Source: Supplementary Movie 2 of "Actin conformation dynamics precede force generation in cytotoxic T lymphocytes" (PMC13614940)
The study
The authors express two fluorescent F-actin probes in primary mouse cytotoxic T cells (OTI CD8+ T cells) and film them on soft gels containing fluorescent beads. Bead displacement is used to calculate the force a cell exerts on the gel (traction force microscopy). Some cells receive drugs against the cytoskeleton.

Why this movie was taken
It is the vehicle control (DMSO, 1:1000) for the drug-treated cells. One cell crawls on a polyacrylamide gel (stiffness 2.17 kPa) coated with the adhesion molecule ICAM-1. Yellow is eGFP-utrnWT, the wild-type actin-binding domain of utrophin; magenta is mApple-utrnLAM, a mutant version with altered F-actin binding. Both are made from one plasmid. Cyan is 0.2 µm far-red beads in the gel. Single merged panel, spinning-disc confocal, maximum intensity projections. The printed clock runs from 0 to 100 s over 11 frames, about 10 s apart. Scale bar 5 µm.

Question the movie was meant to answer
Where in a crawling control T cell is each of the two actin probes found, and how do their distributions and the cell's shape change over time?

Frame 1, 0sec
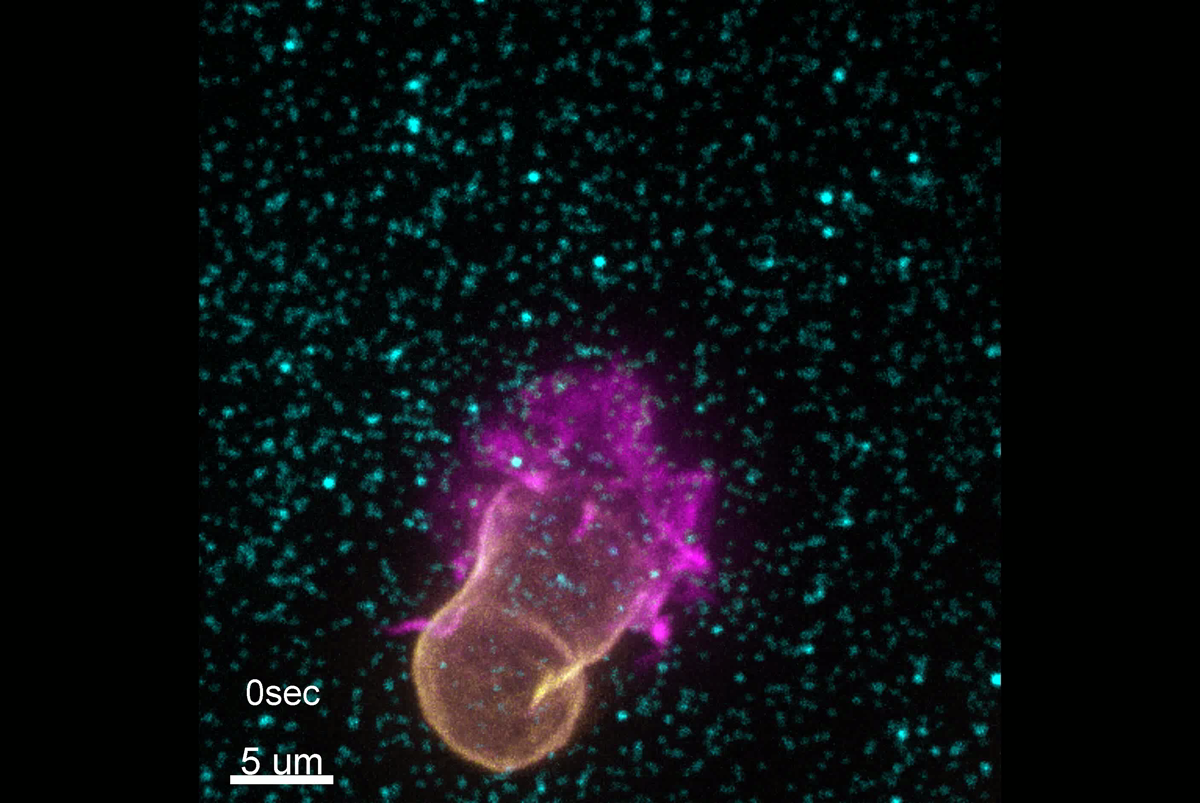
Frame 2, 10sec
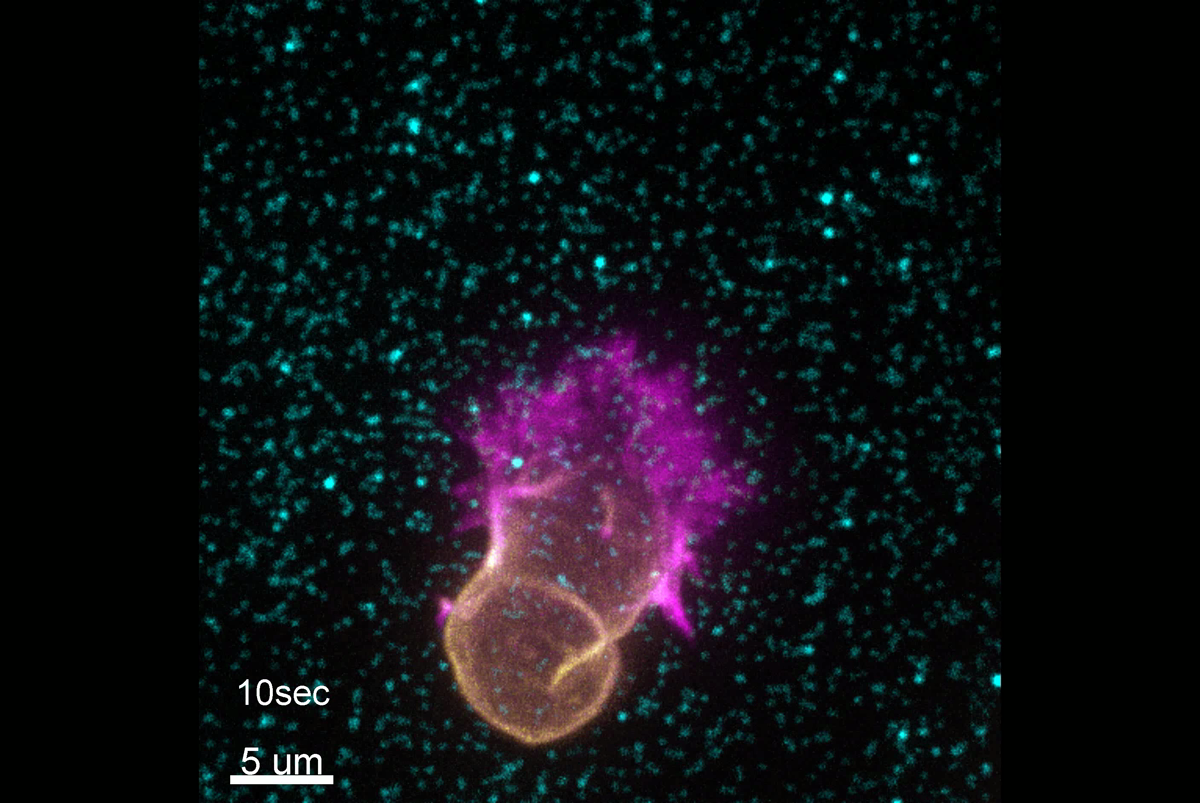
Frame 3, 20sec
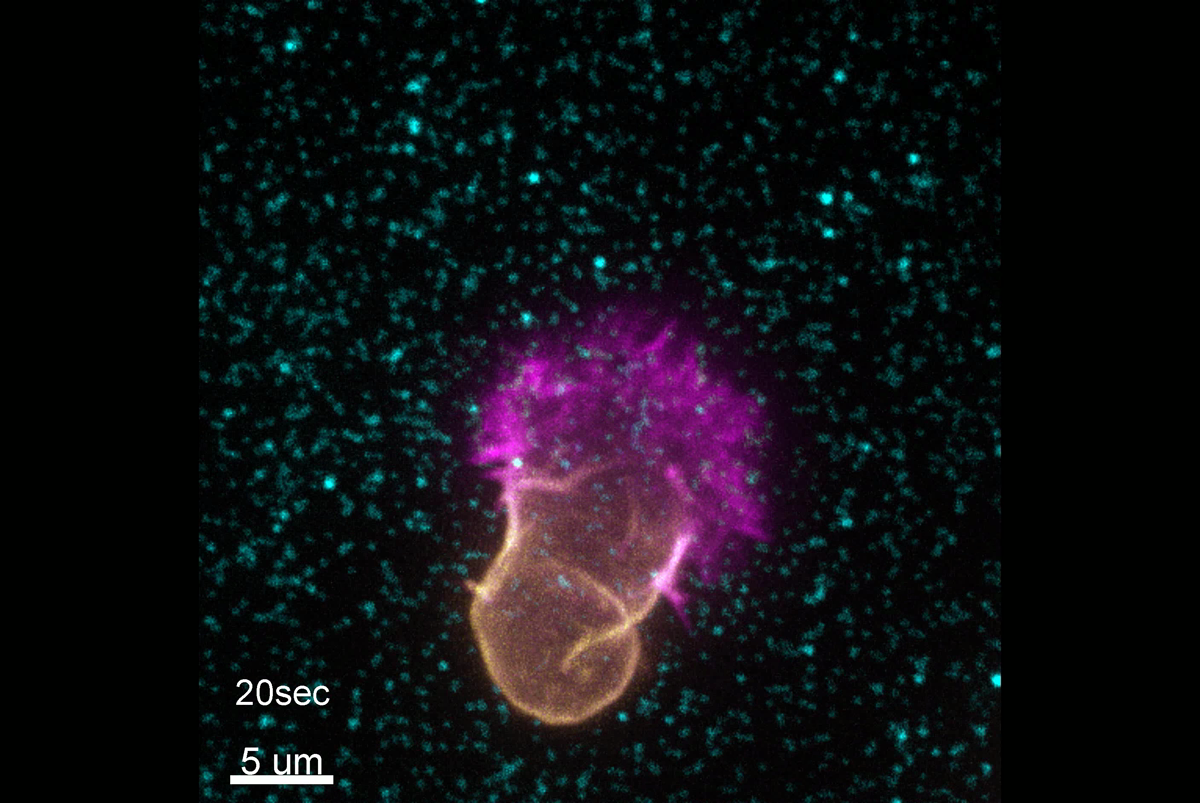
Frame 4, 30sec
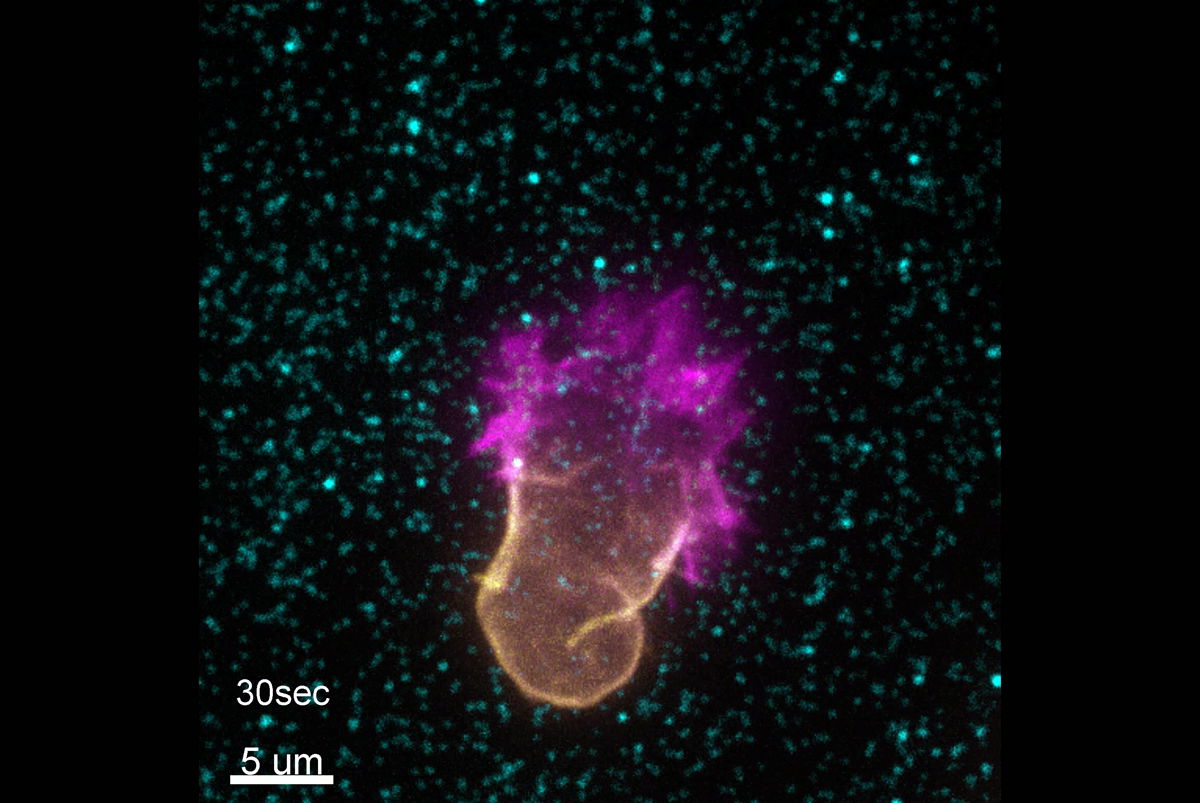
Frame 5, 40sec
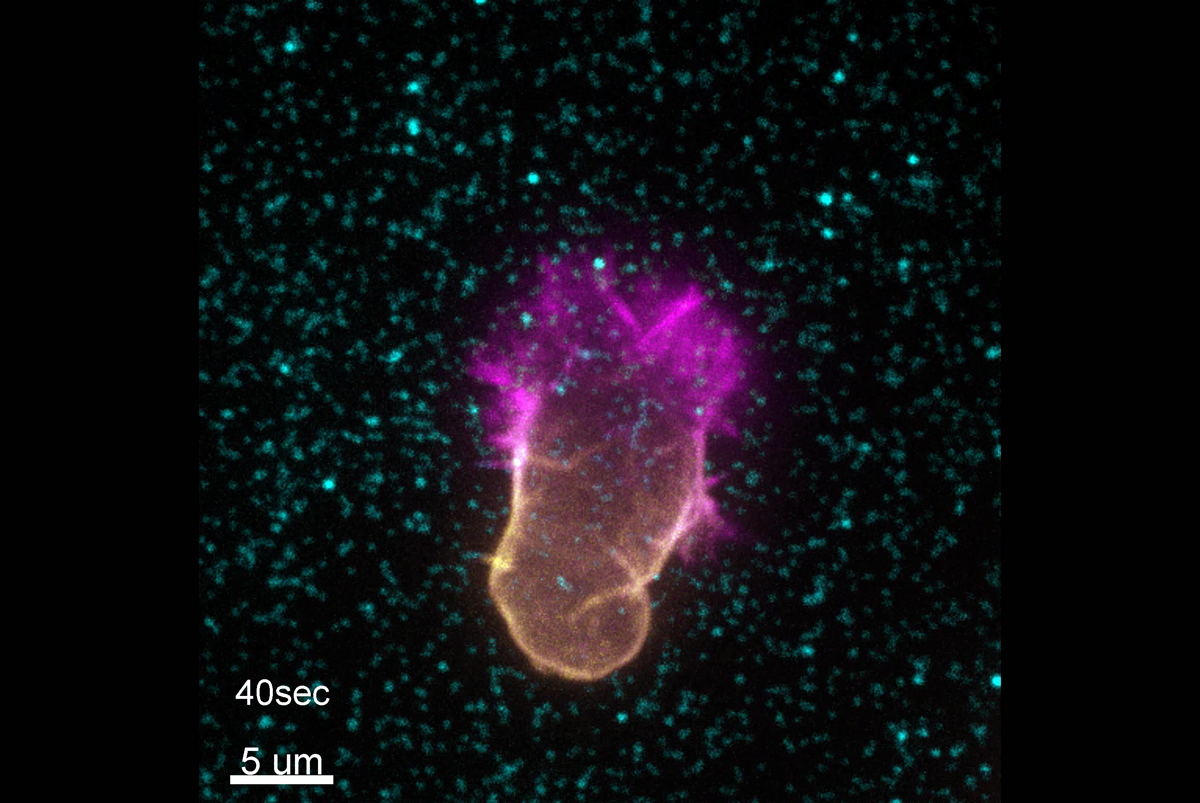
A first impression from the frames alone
A single spike retracts to a nub and switches from utrnLAM-rich to utrnWT-rich within about 20 s. Seen: a utrnLAM-rich spike at 0 s is a short nub by 10 s, mostly utrnWT by 20 s, and rides forward with the neck as a utrnWT-rich point until about 80 s. Because the structure is traceable, the probe difference is not only a fixed front-rear map: one small site changes identity in place. Inference: the actin may mature or come under tension, branched or bundled filaments may be replaced by cortex, or membrane geometry may change. The merged projection cannot separate these.

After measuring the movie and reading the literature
Retracting T cell spike leaves a utrnWT-rich spot
In one crawling killer T cell, a thin spike pulled back and lost most of the probe that marks front-type actin within about 20 seconds, and the probe that marks rear-type actin then built up at its root; larger collapsing protrusions in two other filmed cells shifted the same way.

Tests that could not be run come first: raw two-channel data at about 1 s, a membrane marker, swapped fluorophores, and a count of many spikes. What follows rests on one spike in one cell.

The observation is real. At 0 s the left neck carries a spike that is almost all utrnLAM, the front-favouring probe (LAM fraction 0.82). It shrinks about fivefold in 10 s to a nub (0.64), is even at 20 s (0.51) and then stays at 0.44-0.48 (repeated). At its base utrnWT rises from 125 to 182 by 40 s, against 101-126 in the rear cortex beside it, and is the brightest sampled rear-rim spot from 20 to 80 s. Saturation, drift and bleaching do not explain this.

"Changes identity in place" is too strong. The protruding part loses LAM and gains no WT in total. Its final ratio is that of other small edge pieces. The rise is in the base, which was already WT-bright at 0 s. So two things happen side by side: the LAM structure disappears, and WT actin builds up at its root.

Is this only position along the cell? With the same mask, protrusions on the right flank at a similar distance from the rear keep 0.79-0.87 LAM, and one dragged spike nearer the rear keeps 0.68-0.71. That speaks against a fixed map as the whole answer. But the cortex in front of the nub also loses LAM, and a pNB cell's flank drifts similarly without a collapse, so position contributes.

Repeats: in 2 of 4 other movies a LAM-rich tail or lobe collapses and its WT/LAM ratio rises, 0.86 to 2.14 and 0.16 to 2.45 in 60 s. The tail ratio fell first while stretched and dropped again later. The CK666 knob is partial, losing LAM with nearly flat WT. The pNB movie is not testable. One cell per drug allows no statement on mechanism.

I favour retraction-coupled replacement (about 55%); LAM loss plus base folding is the main rival (about 20%). Tension and ageing are untested.

The paper reports LAM at filopodial tips and a LAM-to-WT change over minutes at synapses, but not this event. A different probe marks retracting cortex in Dictyostelium. What remains new is a small time-resolved case.

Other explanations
1. Fixed front-rear map as sole cause (about 15%). For: neighbouring LAM decline; pNB drift; whole-cell trend in Movie 1. Against: position-matched right protrusions stay LAM-rich in this cell, though right and left flanks may differ.
2. LAM spike lost, exposing cortex, with folding or projection brightening the base (about 20%). For: protruding part gains no WT; the nub ends at the ratio of ordinary edge pieces; a pNB fold is bright in both probes. Against: base WT exceeds neighbours for 60 s while LAM there does not rise with it. This would make the 'switch' much less interesting and is the strongest rival.
3. Different structures mistaken for one (about 5%). For: 10 s gaps; another LAM blob ahead at 0 s. Against: intermediate nub at 10 s and steady advance.
4. The original filaments convert in place (about 5%). No filament is followed, and the area falls about fivefold in 10 s.
5. Bleaching, saturation or channel lag (<3%): sums near stable; saturation biases against; lag cannot leave a 60 s focus.

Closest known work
Nearest opened: PMC13614940 (source). Same probes and cells; already states filopodial-tip LAM bias and a LAM-to-WT change at the synapse over about 100-800 s. Left as new: the time course of one retracting spike and of two larger collapsing protrusions.
PMC7688639 (opened, passages): probe origin; utrnLAM favours lamellipodia, dwell times about 1 s. Static front/back ratios in the passages read. Fast exchange means probe lag is unlikely to explain 10-20 s.
PMC3192770 (opened, passages): a myosin motor-domain probe in Dictyostelium enriches on retracting cortex, also in myosin II-null cells, and on aspirated cortex within 15 s. Same kind; different probe, organism and structure.
PMC11378911 (abstract only): Rho absent in protrusions, active in retractions. PMC6689027 (abstract only): myosin IIA at filopodia bases.

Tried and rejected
First crop was not tracked and lost the site after 30 s; replaced. The right-spike measure in a check selected the brightest LAM pixels and so was biased towards LAM; replaced by the same unbiased mask as the nub, which gives 0.68-0.71 at 60-100 s, so the contrast survives. A possible second retracting piece on the right neck (0.76 at 30 s, 0.48 at 40 s) sits by the neck cleft, cannot be told from it, and is not counted. First CK666 threshold failed, redone. Peak WT was suspected of saturation, so green/blue was used; the 70-80 s box ratios include a bright bead and are not used. Movie 1 boxes are hand-placed and include some body. Movie 4 was dropped from the repeat count because its knob is not a spike and its WT sum barely rises. Searches gave nothing closer.

